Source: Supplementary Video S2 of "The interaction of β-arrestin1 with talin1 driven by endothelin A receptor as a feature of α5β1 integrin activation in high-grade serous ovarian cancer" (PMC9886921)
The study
The authors use human ovarian cancer cell lines and patient-derived cells, 3D spheroids, organotypic cultures and mice to test how endothelin-1 (ET-1) signalling relates to integrin activity and tumour cell behaviour.

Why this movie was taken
It is the ET-1 condition of a co-culture series that also has an untreated control and inhibitor conditions. One cancer spheroid is placed on a monolayer of human primary mesothelial cells grown on fibronectin. The mesothelial cells carry a fluorescent label, apparently the magenta signal; the spheroid is seen in the grey transmitted-light image overlaid on it. The label is probably CellTracker Deep Red and the spheroid probably SKOV3 (widefield, ×20), but the text also mentions OVCA433 and patient-derived OV.GEM#20 spheroids, so this is unsure. ET-1 is used at 100 nM. Single panel. The methods give one image every 30 min for 24 h; no clock or scale bar is visible.

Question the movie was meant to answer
With ET-1 present, what happens over time to the spheroid and to the mesothelial layer beneath and around it?

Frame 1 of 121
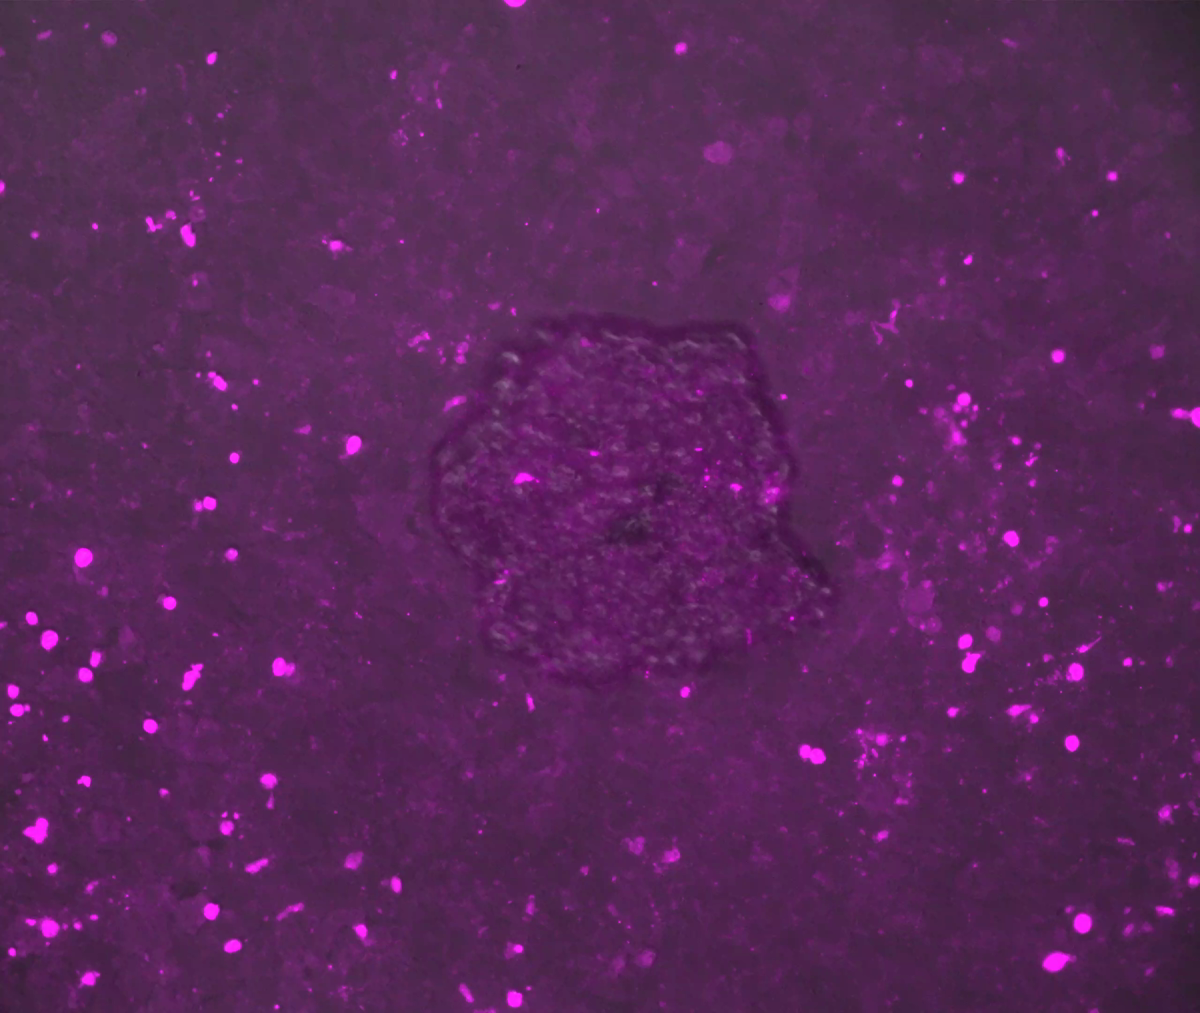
A cluster of ovarian cancer cells has been set down on a stand-in for the lining of the peritoneum, where this cancer usually spreads. The lining is a sheet of primary human mesothelial cells, which normally cover the matrix and shield it from attachment. In other work, clearing such a sheet depends on integrin grip on the matrix and actomyosin force, with mesothelial cells retracting as cancer cells spread (PMC8337086). ET-1, acting through the endothelin A receptor and β-arrestin1, may strengthen that integrin activity; this movie tests whether the spheroid spreads and clears the layer when ET-1 is present.

At the start, the barrier is almost closed. Mesothelial label forms a nearly continuous sheet that runs up to the spheroid and is seen through it. The exceptions are one or two tiny label-free gaps beneath the middle of the spheroid, together about 1% of its footprint, and another by its corner-like projection. They may be flaws in the monolayer or the first cells already displaced; a single image cannot tell. The spheroid's cells are packed into a many-celled, irregular mass with a sharp edge, and none is clearly crawling out.

Small, intensely labelled round bodies scattered far from the spheroid are probably rounded or dying mesothelial cells and label-rich debris, so they cannot be credited to invasion.

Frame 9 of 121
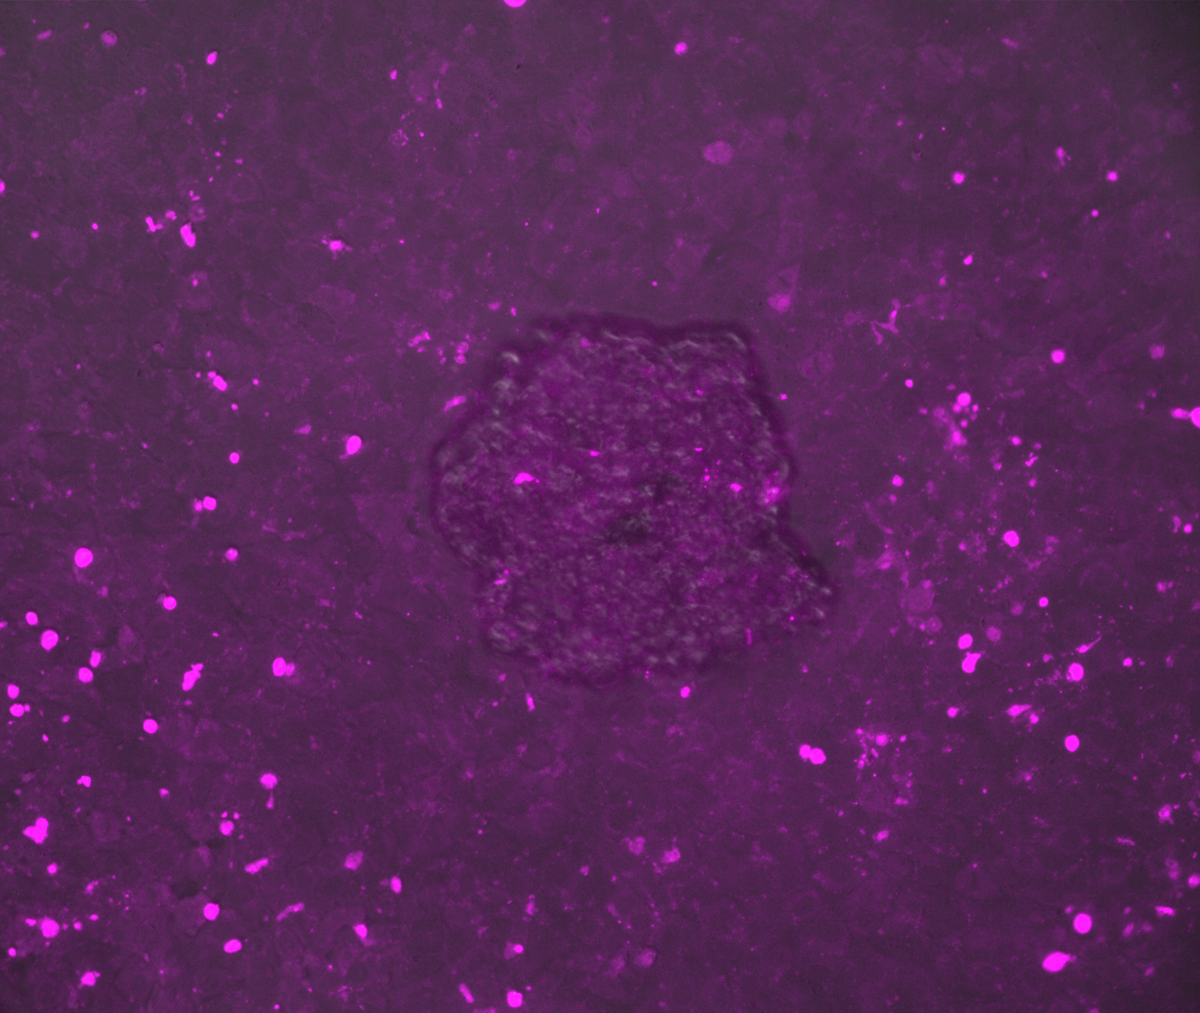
The spheroid and the mesothelial layer show no change, because these frames hold a single recorded image rather than following the cells through time. The cancer cells keep exactly the same outline, the same tiny gaps sit beneath the spheroid's middle, and even the loose-looking round bodies stay in place.

The stillness therefore says nothing about how quickly ET-1 acts or how firmly the round bodies are attached. Receptor signalling and integrin activation typically begin within minutes in other cells, and a spheroid must still build adhesions and pull before it displaces the cells below, but any such lag cannot be measured here. It also agrees with the frame count: one image per 30 min for 24 h would give about 49 images, not 121, so images must be repeated.

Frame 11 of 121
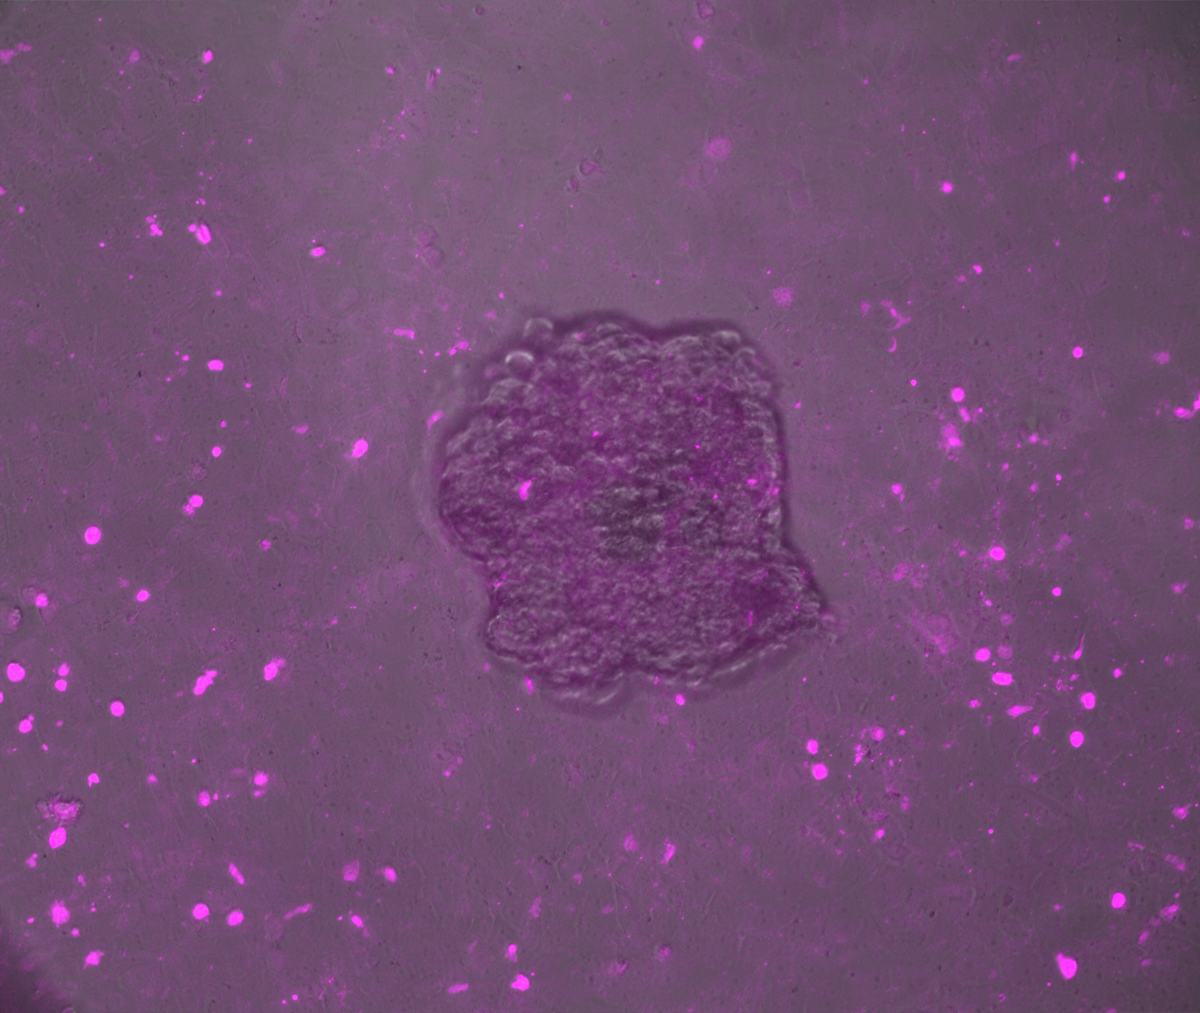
The mesothelial barrier is opening beneath the spheroid. The tiny gaps under its middle have become two label-free holes, one larger than the other, separated by a thin strand of labelled cells; together they cover roughly 6% of the footprint. Their sharp edges do not follow the spheroid's own texture, as expected if mesothelial cells are parting below it. Cancer cells over a weak point are probably gripping exposed matrix and pulling or pushing neighbours aside, although sharper focus makes the holes easier to see and the pull itself is not visible.

The spheroid's outer edge has not advanced. Cells now stand out as low lobes along its lower margin and as rounded cells at one shoulder, but better focus could produce much of this. Clearing is thus beginning from inside the footprint, hidden under the mass, rather than from a crawling front.

The dimmer-looking sheet outside cannot be read as mesothelial loss, because the transmitted-light background brightened. The scattered round bodies have shifted in different directions, so they are loosely held or carried by moving mesothelial cells. Without the control, none of this can be credited to ET-1.

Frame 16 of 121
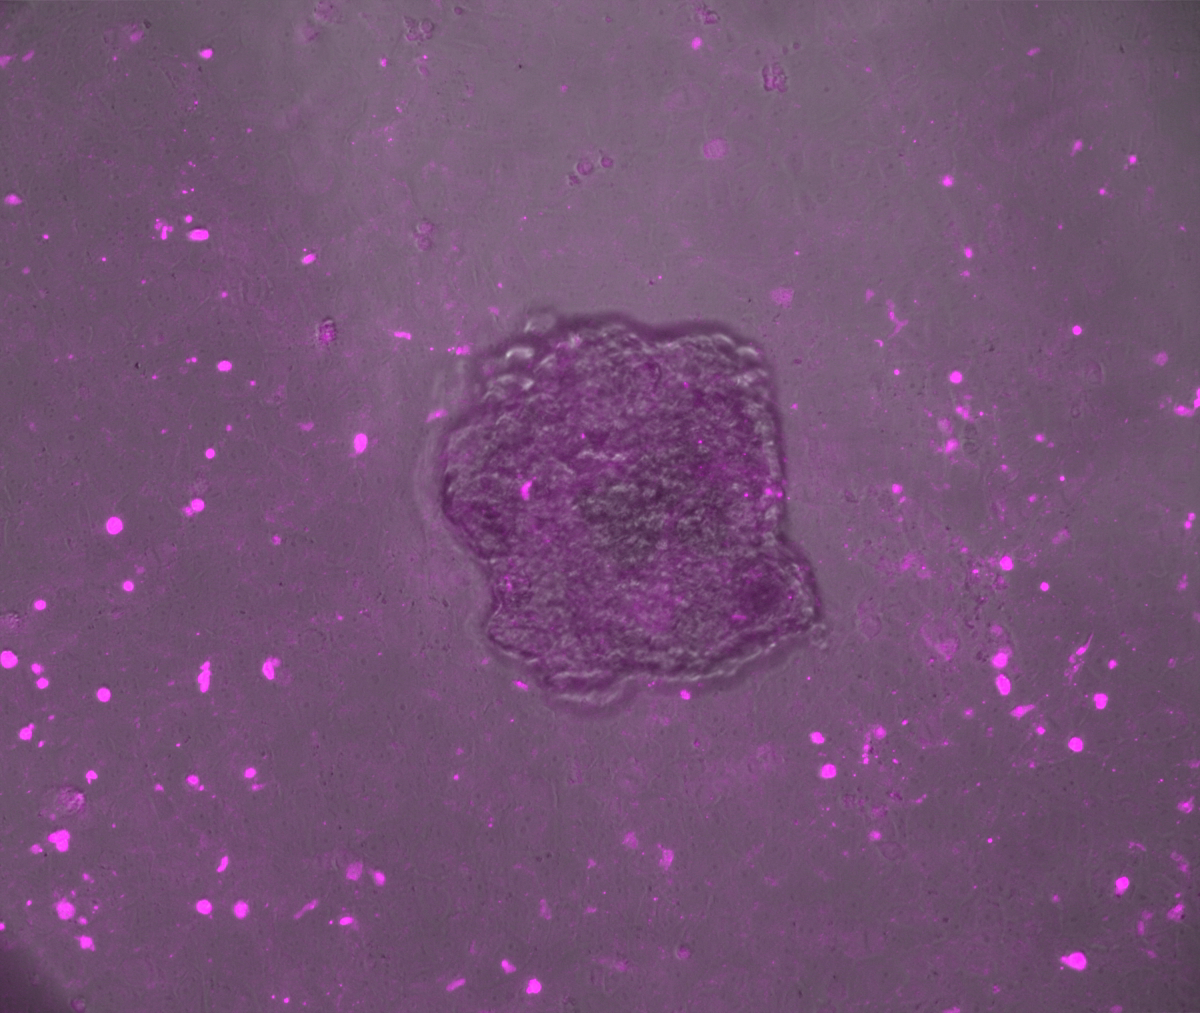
The mesothelial layer keeps opening under the spheroid while the cancer cells only reshape their outer margin. The larger of the two label-free holes has widened and the strand between them has thinned; together they now cover roughly 8–10% of the footprint. Neighbouring mesothelial cells are probably losing grip on the matrix or on one another and retracting, while labelled cells still surround the holes on every side.

The tip of the corner-like projection is blunter, the lower border is smoother, and individual cells stand out less. Contacts between cancer cells may be pulling the edge tighter, though a small focus change could produce part of this. No cell has crawled out.

Around the spheroid, bright round bodies have moved in different directions rather than all outward. That suggests ordinary jostling outside the footprint, so displacement is still local to the layer beneath. A few grape-like, dimly labelled bodies well away from the spheroid are probably blebbing or dying cells, or loose cells settling; their distance argues against invasion as the cause.

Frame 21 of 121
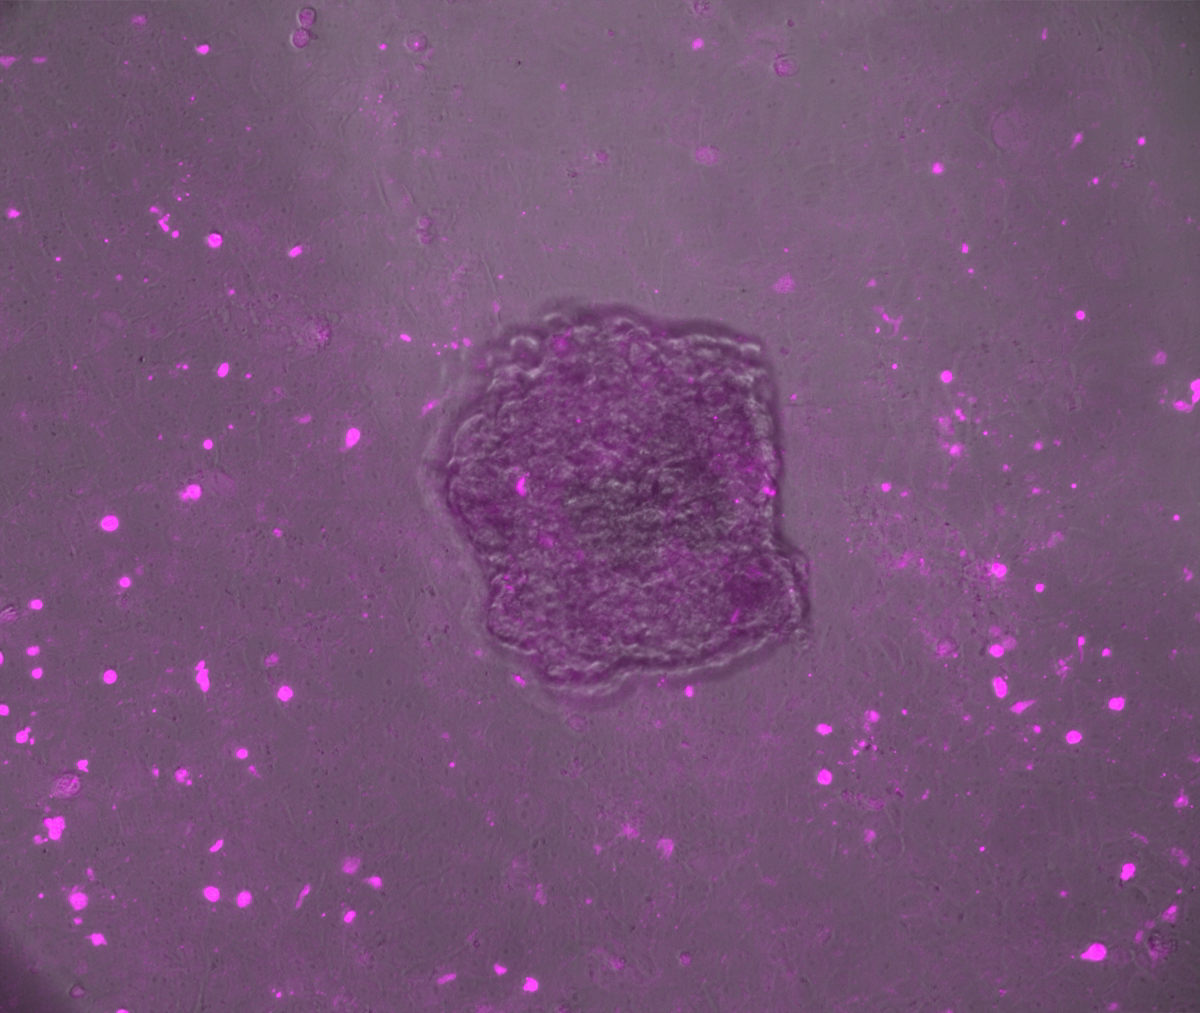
The spheroid rounds up above a hole that is still growing. The two gaps in the mesothelial layer are joining around the remnant of the strand between them and now cover about 11–12% of the footprint. Cells in that strand are being thinned or pulled back from both sides, so clearing proceeds by enlarging and merging openings that already exist. Label remains in a broad ring around the hole, so the opening is still enclosed and does not reach the spheroid's edge.

The corner-like projection has pulled in and become blunter, and the loosely rounded cells at the shoulder sit closer to the mass. Cohesion between the cancer cells, probably cadherin contacts under actomyosin tension, could round the margin while cells underneath grip and pull. The loss of projected area is only a few percent or less, and focus could contribute.

Labelled bodies outside move both toward and away from the spheroid, so no push reaches beyond the footprint. Some grape-like bodies far away look smoother and rounder and one has nearly blended into the layer, so some may be cells that blebbed temporarily rather than died.

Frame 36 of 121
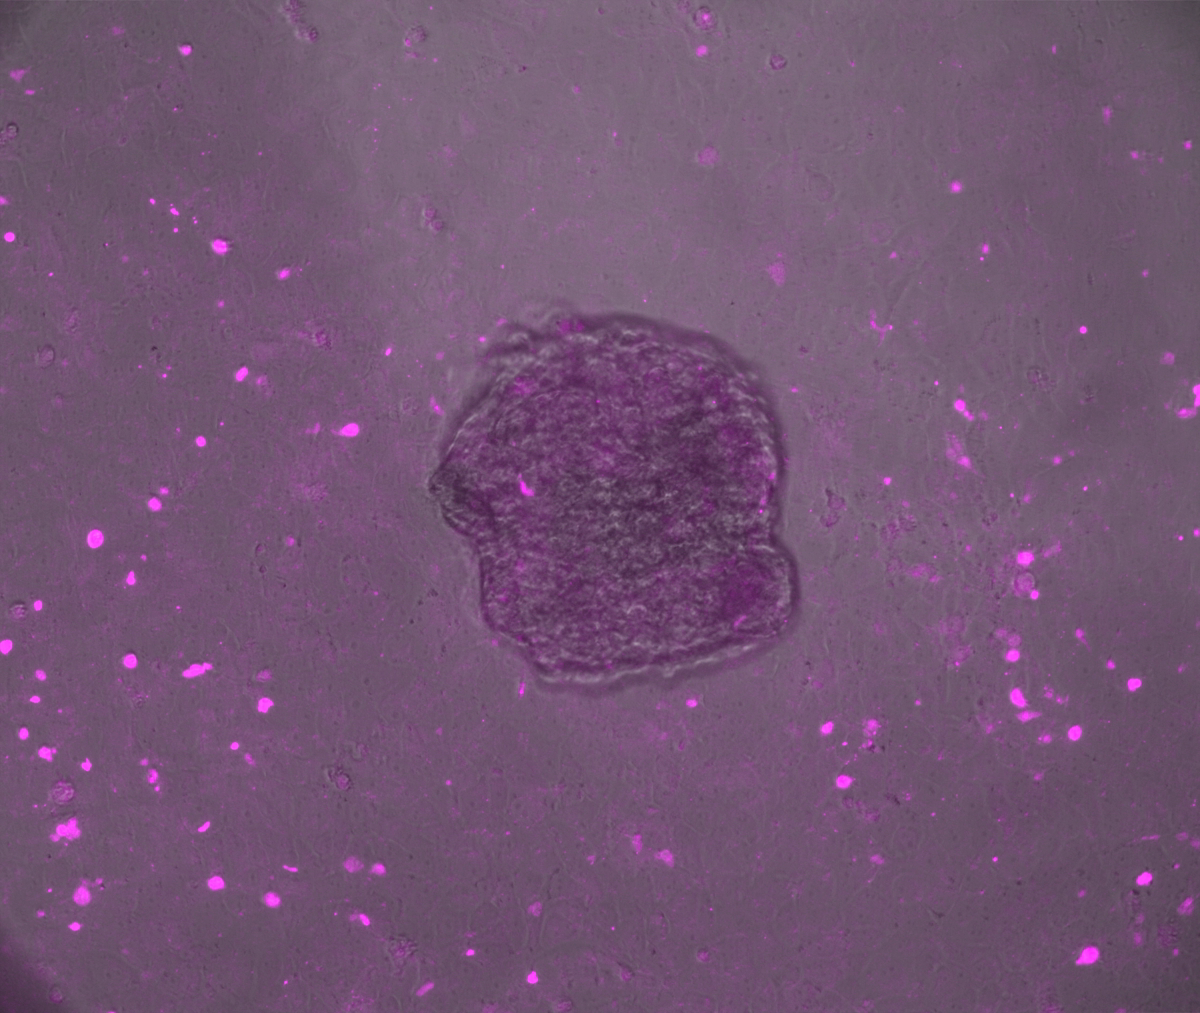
The mesothelial layer now opens at a second site, on the spheroid's flank opposite the old projection. A small label-free gap first appears there during this interval, enlarges, and lies directly under and beside the small, dense knob of cancer cells that has become distinct, set off by a crease. The cells of the knob are probably bunching into or over this opening, where matrix may be exposed. None has yet flattened into a visible leading edge.

Beneath the middle, the two earlier holes have merged into one irregular opening covering about 16–18% of the footprint, with only a remnant of the strand left inside. The hole is extending toward the far shoulder, and labelled mesothelial cells remain around it.

The rest of the spheroid continues to compact: its outline is smoother, one corner has rounded off and the projection is a blunt lobe. Strong cancer-cell cohesion can explain that rounding, and it coexists with clearing underneath. Outside, labelled bodies drift in mixed directions and one elongated body swings round in place, so the movement of the layer is still confined to the footprint and its edge.

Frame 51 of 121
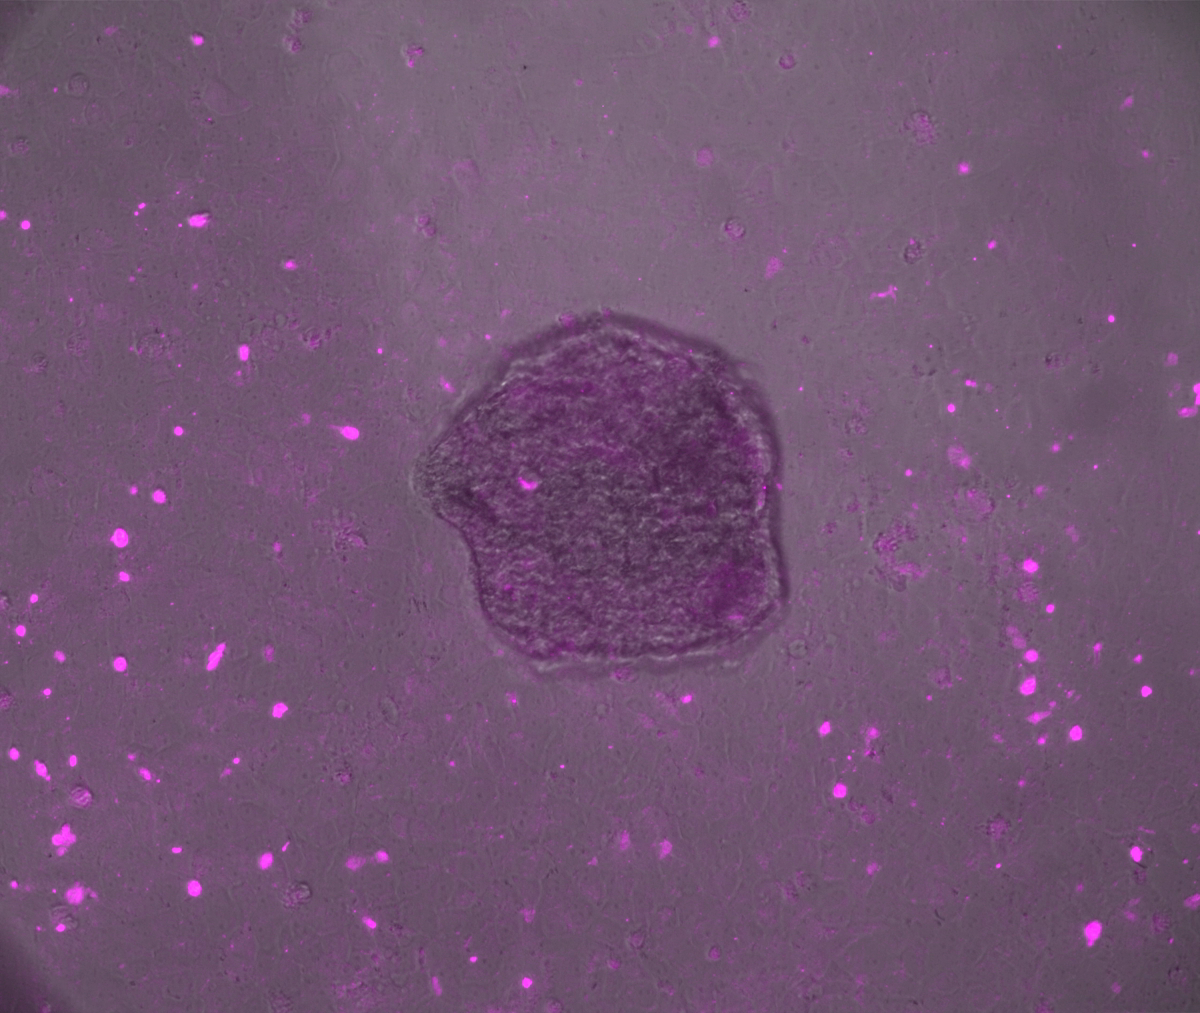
Cancer cells begin to spread where the mesothelial layer has already opened. The knob on the flank opposite the old projection has gone from a dark bunch to a paler, granular lobe reaching slightly farther out, and it lies over the label-free gap that appeared there earlier and is still enlarging. The cells are probably flattening as integrins take hold on exposed fibronectin, though neither the matrix nor the integrins are labelled. Because the gap preceded the lobe, spreading onto cleared ground fits better than crawling over an intact sheet.

The main opening under the spheroid has grown to about a quarter of the footprint and now extends toward the far shoulder. Labelled cells remain in a patch at one side and in a band along the lower border, so mesothelial cells are being displaced unevenly rather than from one circular front.

The outline meanwhile keeps compacting: the old projection has nearly merged into the border and the loose shoulder has tightened. Outlying bodies drift in mixed directions, so no outward push travels through the layer. More grape-like bodies have appeared, many far from the tumour, so local invasion is an unlikely cause.

